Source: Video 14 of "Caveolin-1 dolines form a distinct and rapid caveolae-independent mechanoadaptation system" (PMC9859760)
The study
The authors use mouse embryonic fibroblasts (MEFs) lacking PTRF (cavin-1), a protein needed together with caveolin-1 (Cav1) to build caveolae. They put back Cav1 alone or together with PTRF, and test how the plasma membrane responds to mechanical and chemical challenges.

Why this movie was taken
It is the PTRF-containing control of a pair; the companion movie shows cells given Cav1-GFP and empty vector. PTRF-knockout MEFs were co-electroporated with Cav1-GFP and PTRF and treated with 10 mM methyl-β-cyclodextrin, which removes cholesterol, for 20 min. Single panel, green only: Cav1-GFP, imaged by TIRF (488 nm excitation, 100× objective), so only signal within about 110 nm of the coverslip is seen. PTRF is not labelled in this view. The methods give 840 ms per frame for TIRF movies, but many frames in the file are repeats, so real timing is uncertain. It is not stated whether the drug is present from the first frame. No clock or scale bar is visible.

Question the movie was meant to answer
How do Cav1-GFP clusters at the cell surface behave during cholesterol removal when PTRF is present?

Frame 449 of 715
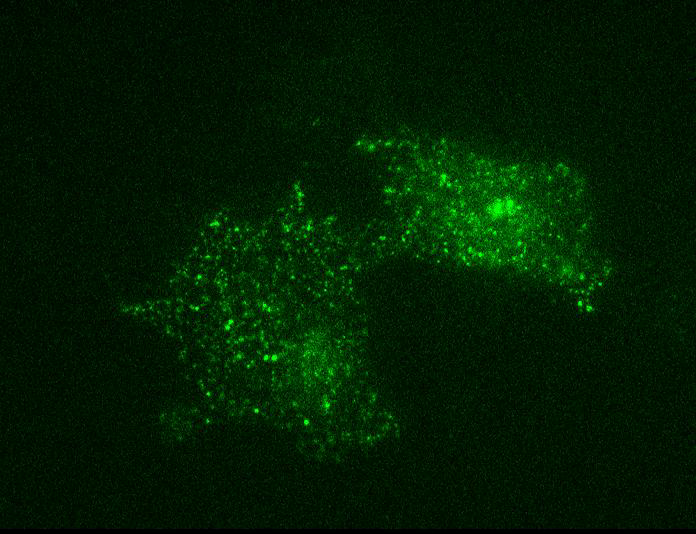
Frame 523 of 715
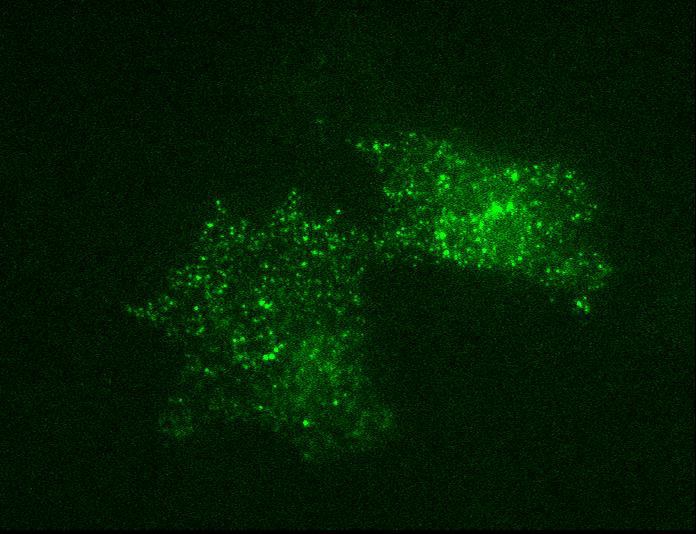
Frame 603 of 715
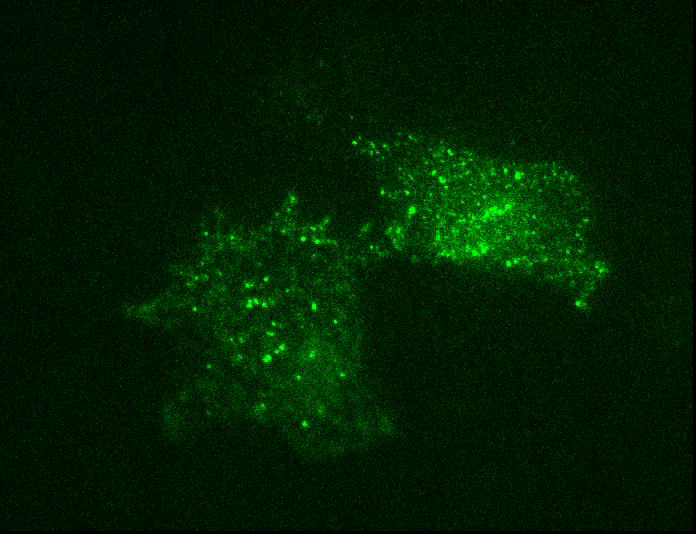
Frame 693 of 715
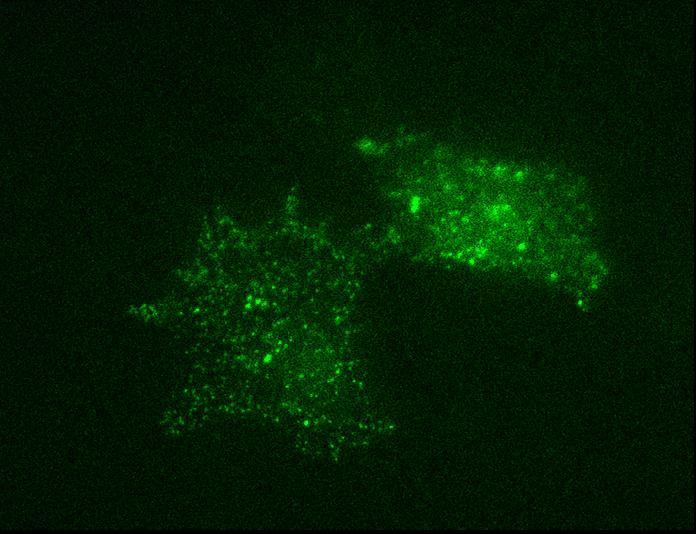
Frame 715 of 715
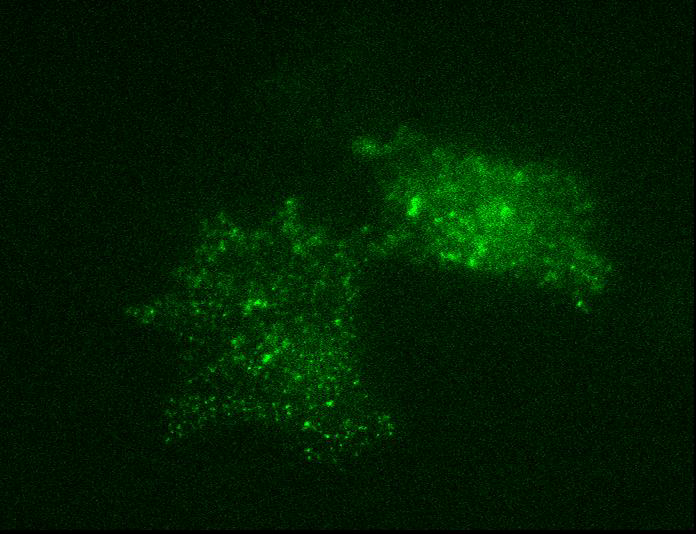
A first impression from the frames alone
Large Cav1 bodies and fine puncta go in and out of sharpness separately, suggesting two Cav1 populations at different depths. Seen: in the lower cell the fine puncta blur to haze by 592-653 while the large spots beside the haze stay compact. At the 661-663 step the fine puncta return together and the large spots no longer dominate. In the upper cell the fine puncta blur at that step, yet the elongated body near the contact becomes bright and stands out. Inference: the focus drift works as an accidental depth section, with fine puncta as surface caveolae and many large bodies as endosomes or deep caveolar rosettes slightly above them. If so, breakup or loss of a large body says little about caveolar coats at the surface, which matters because the authors circle large bodies. Larger or brighter objects also survive blur better, so size alone could explain part of it.

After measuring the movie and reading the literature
Some bright caveolin bodies ignore focus changes
At one refocusing of this movie, in one cell, most of the brightest caveolin bodies kept their sharpness while the small dots around them blurred, hinting that they sit at another height or are taller, but this did not hold at an earlier refocusing or in the neighbouring cell.

Caveolin-1 can sit in surface pits, clusters of pits and internal compartments. A microscope losing focus could separate these by accident, which is the first reader's claim for the end of this movie.

What speaks against it comes first. I tested five refocusings, three in this movie and two in the companion without PTRF. One is clear, one is weak and three show nothing. The decisive experiments, a z-series or a surface-access label, cannot be done on this file.

The clear case is the lower cell at frames 661-663. Its fine dots had faded into haze and return together while mean brightness hardly changes and the neighbouring cell loses sharpness. This is a focus correction, not biology. Three followed bright bodies kept nearly the same width while fine-dot signal at the margin changed about tenfold; a fourth, in the margin, partly blurred.

Bright things survive blur better, so I blurred the sharp frames until the local fine dots matched the blurred ones. Of the 20 brightest bodies, 18 were brighter and 18 narrower than this predicts; three windows without a refocus showed no effect. On rechecking, the brightness part proved unsafe: saturated bodies alone can produce it, and among unsaturated bodies it depends on how they are chosen. The width part held. Using only unsaturated pixels, 11 of 14 to 15 of 17 bodies were narrower than predicted in all five ways of choosing them, against 8 of 17 at frame 291 and 5 of 9 in the upper cell. A saturated one-plane simulation gave 12 of 15, not significant, so some bias remains, and the balanced result (p=0.013) does not survive correction for five tests.

In the upper cell the elongated body said to emerge at the step had been growing since about frame 581.

Seen, then: in one cell, at one step, bright bodies and fine dots respond differently to focus. Untested: whether the bodies are higher or taller, internal or surface-connected, and whether the dots are caveolae. A similar picture in the cell lacking PTRF warns against that last label. Both pools of caveolin are already known; only this instance is new.

The paper does not discuss it in the passages read. Fig. 7c is a maximum projection that mixes focus states; Extended Data Fig. 7 shows other experiments. One of two circled objects appears, pauses for about 30 frames and spreads into faint dots, which could be a carrier dispersing as well as a cluster splitting. That is a lead from one untracked event, and does not overturn the pooled comparison.

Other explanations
1. Size, brightness and clipping let bodies survive blur. For: fits 291, the upper cell and frame 46 of Video 13; synthetic clipping reproduces the brightness excess 15/15 and part of the width effect (12/15, p=0.33). Against: clip-resistant width at 662, all five choices, with far less clipping (0.05 against 0.43 of central pixels). As full explanation 0.3. 
2. Field or cell tilt. For: the two cells refocus oppositely and the margin changes most. Against: blur was calibrated locally; but calibration at some bodies is uncertain (local sigma 1.2-3.0 px for A-D). As full explanation 0.1. 
3. Tall surface-connected bodies (rosettes, folds). Fits A, C and D being equally narrow on both sides; not excluded, about 0.2, inside the axial-extent reading. 
4. Fine dots truly vanishing and reforming. Against: return within 2 frames, little change in mean intensity, opposite change next door. Under 0.05. 
5. Turnover or motion: explains most of the 16 pre-sharp spots, not A-D.

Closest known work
Nearest: PMC7939723 (opened), review: caveolae bud and fuse with early endosomes, Cav1 reaches Rab5/Rab7 compartments, rosettes form at the membrane, TIRF sees about 200 nm. Same: surface and internal Cav1 pools. Left as new: only that a focus correction in this published control movie appears to separate them in one cell. 
PMC5144149 (opened): overexpressed Cav1-GFP forms internal aggresomes; COS-7, mainly one perinuclear inclusion, not scattered bodies. 
PMC7239661 (opened): TIRF of Cav1-mCherry sorted by track duration and speed, not depth. 
PMC9282494 (opened): 3D localisation sorts Cav1 blobs in four classes, largest perhaps rosettes; fixed cells, no claim in the passages read that they lie deeper. 
PMC3003328 (Cav1 in endolysosomes): could not be opened.

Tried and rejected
Whole-cell contrast jumps at 73/109 and 366/397: drawn circles. Count of pre-sharp spots: equal to turnover. Global-blur version: modest at 662 (0.82 observed, 0.72 predicted), none at 291 (0.79 against 0.81), and in the upper cell bodies blurred more than predicted (0.56 against 0.67). Bright-spot loss at 662 was 0.24, null median 0.22, so no excess; gain was 0.43 (null max 0.38). Brightness excess as evidence: downgraded, because clipping alone produces it and it depends on selection. At 291 with a later sharp window the few unclipped bodies went against the reading (1/8 brighter, p=0.023). Elongated upper body as a focus effect: grew over about 80 frames. One run failed on a coding error.

